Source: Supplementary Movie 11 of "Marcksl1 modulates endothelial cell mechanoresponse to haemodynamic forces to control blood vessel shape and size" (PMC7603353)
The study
The authors use live imaging of zebrafish embryos to ask how the actin cytoskeleton at the cortex of endothelial cells, the cells lining blood vessels, relates to vessel shape and size under blood flow.

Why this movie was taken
It is a control recording of a wildtype embryo with no overexpression or drug treatment. It shows endothelial cells of a blood-perfused vessel, most likely an intersegmental vessel of the trunk, at 2 days post-fertilisation. Endothelial cells carry Lifeact-mCherry (labels actin filaments) and Myl9b-EGFP (labels non-muscle myosin II). Three stacked panels show the same field: single channels in inverted grey (darker means more signal) at top and bottom, and their magenta/green merge in the middle. Top appears to match magenta and bottom green; probably Lifeact is top and Myl9b bottom, but no label confirms this. The clock runs from 00:00 to 09:50 over 60 frames, about 10 s apart if it reads minutes:seconds, which is inferred. Scale bar 5 µm.

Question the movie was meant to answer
How are actin and non-muscle myosin II arranged at the endothelial cell cortex of a perfused vessel, and what, if anything, happens to them over time?

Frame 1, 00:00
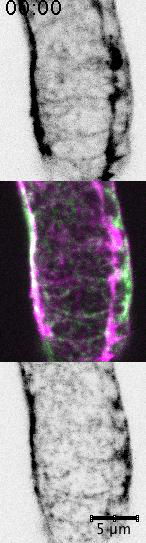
This vessel is a tube about 10 µm across, its wall made of thin endothelial cells that face flowing blood on the inside and tissue outside. Beneath each membrane lies a cortex of actin filaments. Non-muscle myosin II, whose regulatory light chain is Myl9b, can pull on these filaments and generate tension, while cell-cell junctions anchor them to neighbouring cells. Blood pressure pushes the wall outward, so a contractile cortex could resist that load and help set cell shape and vessel calibre. This unperturbed embryo shows how the two components are normally arranged and whether that changes over about ten minutes.

At the start, the wall already carries an organised cortex. Taking the upper panel as Lifeact, actin is densest in two bands along the vessel axis. One lies nearly 2 µm inside the vessel outline, so it is probably a junction crossing the face of the tube. The opposite one coincides with the outline, where a wall seen edge-on also looks brighter. Myosin overlaps actin in that opposite band; beside the inner band it is concentrated instead at the outer margin, the edge-on wall, so it does not simply follow actin abundance. Between the bands, fine actin strands run across the vessel through a diffuse meshwork, with fainter, patchy myosin strands in similar orientation. Such transverse bundles are well placed to carry circumferential tension, but one frame cannot show contraction.

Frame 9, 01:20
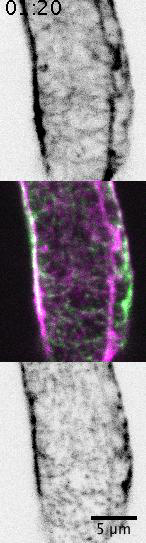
The endothelial cortex is being rebuilt within tens of seconds while the vessel nearly keeps its calibre, so a steady tube wall rests on short-lived actin structures. The clearest event is a compact actin focus, about 1 µm across, that emerges at the edge of the opposite band at 00:20, moves nearly 1 µm away from it by 00:50, stays there through 01:10 and has largely faded by 01:20. Myl9b shows no matching focus, so local actin assembly is more likely than actomyosin contraction. It could be an actin coat on an internalised vesicle or a small membrane protrusion; this view cannot separate them.

The same cortex also sends out broader actin. At the lower end of the opposite band, a mesh spreads almost 2 µm across the wall at 00:20–00:40 and recedes by 01:20, with Myl9b slightly raised in it. Beside the clump on the inner band, a faint actin fan is clearest at 00:10–00:20 and gone by about 01:00. A short oblique actin bundle joins the opposite band at 00:20–00:50 with some myosin along it, then weakens. The bands themselves persist, and myosin stays concentrated at the outer margin. Probably, filament turnover continually redistributes load without closing the vessel.

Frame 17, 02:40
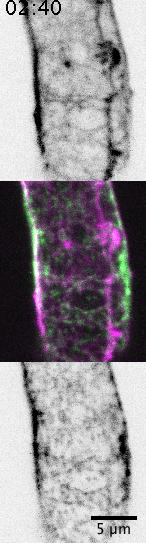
The endothelial cortex is now building two different actin structures. Beside the inner band, the compact clump already there at 01:20 broadens toward the cell surface between the bands from about 01:50, and by 02:30–02:40 it has opened into a fan 2–3 µm wide with short finger-like edges. Myl9b does not accumulate in the fan, which suggests actin polymerisation, probably branched, rather than contraction. If the band is a junction, this could be a junction-based lamellipodium. In another zebrafish vessel, however, those protrusions point along the vessel axis and last about 6 min (PMC6119192), whereas this fan points across it; a membrane ruffle would look similar.

Meanwhile, faint transverse strands consolidate into a sharper bundle that nearly spans the wall by 02:30. Patchy myosin lies along it and around the actin-poor oval just below, so this bundle is the better candidate for carrying circumferential tension. Along the outer margin, myosin strengthens nearer the fan from about 01:30 while a cluster 3–4 µm lower weakens after 02:00. Neither cluster visibly travels, so local exchange is likelier than movement along the wall. The vessel is about 0.3 µm narrower than at the start, too little to call constriction.

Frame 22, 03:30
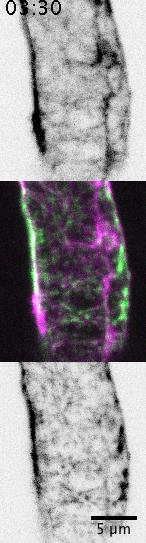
The actin fan is now reorganising into a bundle. A short oblique spike leaves its lower edge at 02:50, thickens by 03:00, and by 03:10–03:20 is a curved arm about 3 µm long that follows the rim of an actin-poor oval. By 03:30 the arm is fainter and straighter, reaching roughly halfway across the wall, while the fan has become a looser mesh. Myl9b is not enriched along the arm, so filament growth or bundling explains its extension better than myosin-driven gathering. By 03:20–03:30, however, a small myosin focus appears at the arm's base, so some pulling there may be starting. Perhaps branched actin is feeding a new transverse bundle, though a ruffle folding over would look similar.

Lower down, the earlier transverse bundle frays and fades, while myosin forms clearer crossing strands below the neighbouring oval. The cortex thus probably shifts its candidate tension-bearing elements rather than keeping one fixed hoop. On the opposite side, actin thickens at the lower end of the band without matching myosin. The isolated actin spot between the bands, seen at 02:40, is gone within 10 s. The vessel's calibre remains steady.

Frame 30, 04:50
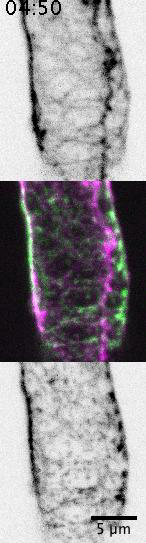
The actin fan collapses back into the inner band, and myosin gathers where it collapses. The arm reaching partway across the wall at 03:30 is only a short hook at 03:40, and a compact Myl9b focus sits on that hook at 03:40–03:50. The fan loosens into a mesh by 04:00–04:10, then an oblique strand and a compact clump on the band replace it by 04:40, with a myosin patch at the clump's outer face from 04:10. The arm therefore did not mature into a transverse bundle. Local myosin pulling could help retract the protrusion; filament disassembly or a ruffle folding back would look similar. At the upper end of the band, a new actin accumulation begins at about 04:10.

Below, a curved transverse strand under the actin-poor oval gains myosin by 04:00, is sharpest around 04:20, and by 04:50 is one of several rung-like strands carrying both proteins. In other zebrafish trunk vessels, such aligned actomyosin bundles accompany local narrowing (PMC12848307). Here calibre stays within about 0.2 µm, so any contraction is local or balanced by pressure. Along the outer margin, elongated myosin patches break into a row of spots, perhaps as filament clusters redistribute. The opposite actin thickening thins.

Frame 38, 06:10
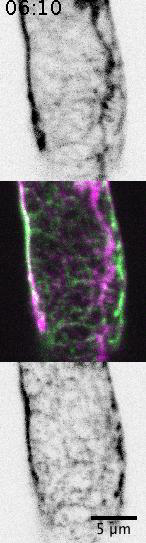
The endothelial cortex enlarges a second actin outgrowth, and this time myosin begins to gather at its base. At the upper end of the inner band, partly outside the view, actin spreads toward the cell surface between the bands as a broad wedge. It is widest from about 05:30, feathered at 05:50–06:00 and still dense at 06:10. Myl9b foci appear at its base from about 05:40 and strengthen by 06:10, well after the actin began to build. This favours polymerisation first, in a junctional lamellipodium or a ruffle, with myosin recruited or captured later. The older clump lower on the band disperses into a longer, feathered stretch with short side branches.

The rung-like strands lose definition by 05:20–05:40, myosin outlines the actin-poor oval at 05:30–05:50, and finer transverse actin strands with patchy myosin appear by 06:00–06:10. Any hoop tension is therefore probably carried by a renewing network. Along the outer margin, myosin spots give way to elongated streaks from 05:20, reversing the earlier fragmentation; clusters may be merging or aligning there. Actin at the lower end of the opposite band compacts without matching myosin. Calibre holds over most of the vessel; the lower end may be starting to narrow, by about 0.2 µm.

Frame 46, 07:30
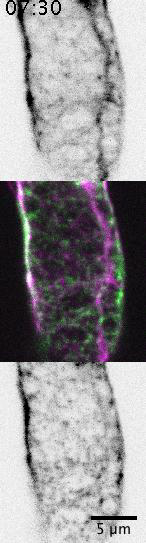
The endothelial cortex now trades band-associated actin for strands framing a clearing in its meshwork. At the lower end of the opposite band, the compact actin mass splits and sprouts short inward branches by 06:40–06:50, then thins through 07:20–07:30. Myl9b shows no burst there, so filament disassembly or debranching is more likely than contraction, although a small shift in focus could contribute. At the base of the upper wedge, by contrast, myosin keeps building through 07:30 while the actin there stops growing.

Between the bands, an actin-poor oval about 3 µm wide becomes distinct from 06:50. Actin strands border it above and below, and myosin is also low inside, with patchy strands beneath it at 07:00–07:20 that soften by 07:30. Tension along the rim could pull the mesh open, but local disassembly or an organelle pressing against the cortex would look similar.

The feathered inner band regains a compact clump at 06:30–06:40, which disperses within about 20 s. By 07:00–07:30 two small myosin foci sit on the band just below, so both proteins share part of it, and fine actin branches reach toward the outer margin. There, myosin streaks shorten into weaker spots, so their earlier merging was reversible. Calibre holds over most of the vessel, with the lower end slightly narrower.

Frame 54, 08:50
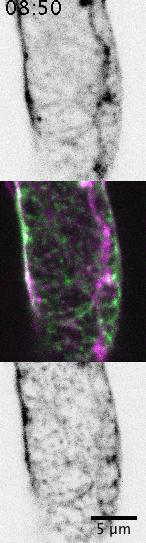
The endothelial cortex gathers actin back into nodes along the feathered inner band, and at one of them myosin follows within seconds. The branches reaching toward the outer margin condense from about 08:00 into a dense node by 08:20. Myl9b first shows as a small focus at the node's outer side at 08:20, is clear at 08:30 and grows through 08:50, as the neighbouring margin streak weakens. This order again suggests that actin assembles first and then recruits or captures myosin, though the lag is only one to three frames and the myosin could extend inward from the margin. The node does not visibly shorten the band. Just below it, thin actin strands have framed a rounded clearing since about 07:40.

Actin also clumps at the band's lower end from 08:10 and thickens higher up by 08:40, with less matching myosin, so assembly or bundling probably dominates there. Beside the opposite band, a small actin focus persists from about 07:50 to 08:50, flickering in brightness without its own myosin, so it lasts longer than a brief spot.

Between the bands, strands around the actin-poor oval cross and rearrange, then blur by 08:50, while an oblique myosin strand persists beneath. The upper vessel keeps its calibre; the lower end is about 0.5 µm narrower than at the start, though it also softens in focus.

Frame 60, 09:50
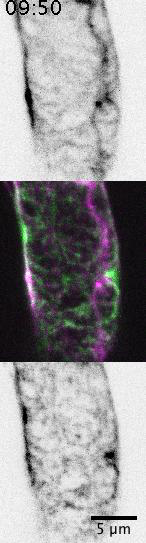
The endothelial cortex builds its largest myosin cluster beside the inner band at the actin node, supporting the actin-then-myosin order. Myl9b grows there from 09:00 into a wedge about 1.5 µm across by 09:40, reaching the outer margin and only partly overlapping actin. The actin node keeps most of its area; by 09:50 its outer part dims and the brightest spot lies at its inner corner. Myosin pulling may compact it, but local disassembly or a small focus change would look similar. Just below, actin strands still frame a ring about 2 µm across, with myosin lining its outer margin, possibly a local tension-bearing frame or cortex around a membrane bulge.

On the opposite band, the small actin focus stretches into a short spur at 09:20 and is gone by 09:40, as the adjacent band thickens with little change in myosin, perhaps by merging. The inner band's lower clump disperses. Beneath the actin-poor oval, myosin forms a patch with little actin, above a strand carrying both proteins.

The upper vessel keeps its calibre to the end, while the lower part has narrowed from about 10.3 to 9.5 µm. Actomyosin contraction is one candidate, but tilt or loss of focus could contribute. This unperturbed cortex is continually rebuilt, sometimes in sequence, sometimes separately.

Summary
The endothelial wall carries a thin actomyosin cortex beneath its membrane, with two dense longitudinal actin bands: an inner one that is probably a junction, and an opposite one at the edge-on wall. Actin assembly reshapes the cortex locally, while myosin II can tense it against blood pressure. Over ten minutes, the vessel stayed about 10 µm wide, narrowing slightly at its lower end, while its cortex was rebuilt within tens of seconds. Actin spread from the inner band as a fan (02:30–02:40), extended a short-lived arm (03:10–03:30), then withdrew as a myosin focus appeared at the arm's base (03:20–03:50). A second outgrowth built from 04:10, was broad by 05:30, and gathered myosin from 05:40. Both began with little myosin, which favours polymerisation first. Between the bands, rung-like strands carrying both proteins formed by 04:50, lost definition by 05:40 and were replaced by finer strands, some framing actin-poor ovals. Along the outer margin, myosin alternated between streaks and spots and weakened late. From 08:00 actin condensed into a node; myosin appeared there by 08:20–08:30 and grew through 09:50 while the actin node largely persisted. Tension probably passes through a renewing network rather than fixed hoops.

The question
The movie answers this partly. Actin is densest in two longitudinal bands, with a fine, partly transverse mesh between them. Myosin overlaps actin in the opposite band, but beside the inner band it concentrates at the outer margin (00:00, 02:40). Patchy myosin also lies along transverse strands (04:50). Over time both networks remodel, sometimes separately (02:40) and sometimes in sequence (05:30–07:30, 08:10–09:50). After the first few minutes the upper vessel keeps its width; the lower part narrows from about 10.3 to 9.5 µm, mostly after 05:00, where the rungs had formed. In other zebrafish intersegmental vessels, linear actomyosin bundles accompany local constriction (PMC12848307). Here, sideways drift, tilt and softening focus at that end prevent assigning a cause. The arrangement and turnover are clear. Protein assignment fits the merge and the fusion tags but is unlabelled, and tension, junction identity and any effect of flow are not shown. One vessel cannot establish what is typical.

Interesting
Actin fans grow from the inner band with little myosin at first (02:30–02:40, 05:30). They may be junction-based lamellipodia that renew cell contacts, or membrane ruffles; pointing across the vessel rather than along it fits the first less well (PMC6119192). The fans are clear, their identity uncertain. Imaging them with VE-cadherin or ZO-1 and a membrane label, then inhibiting Arp2/3, would test this.

Myosin builds up after actin at the second outgrowth (about a minute later) and at the node (seconds later). Actin may provide a platform for myosin. An outgrowth at 00:20–00:40 had slight myosin from the start, so the order is not universal. Confidence is moderate to low, because there are only two events and one lies at the edge of the view. Measuring the lag across many sites, then inhibiting ROCK or myosin, would show whether myosin drives later retraction.

Along one margin, myosin is rich where actin is comparatively sparse, and its clusters reversibly fragment and align (02:40, 04:50, 06:10). This edge-on wall could belong to a different cell from the inner face, or be a thin actin layer under high tension. The offset is convincing, its cause unknown. Mosaic single-cell labelling with three-dimensional imaging would separate the cells, and laser cuts at both sites would compare recoil.

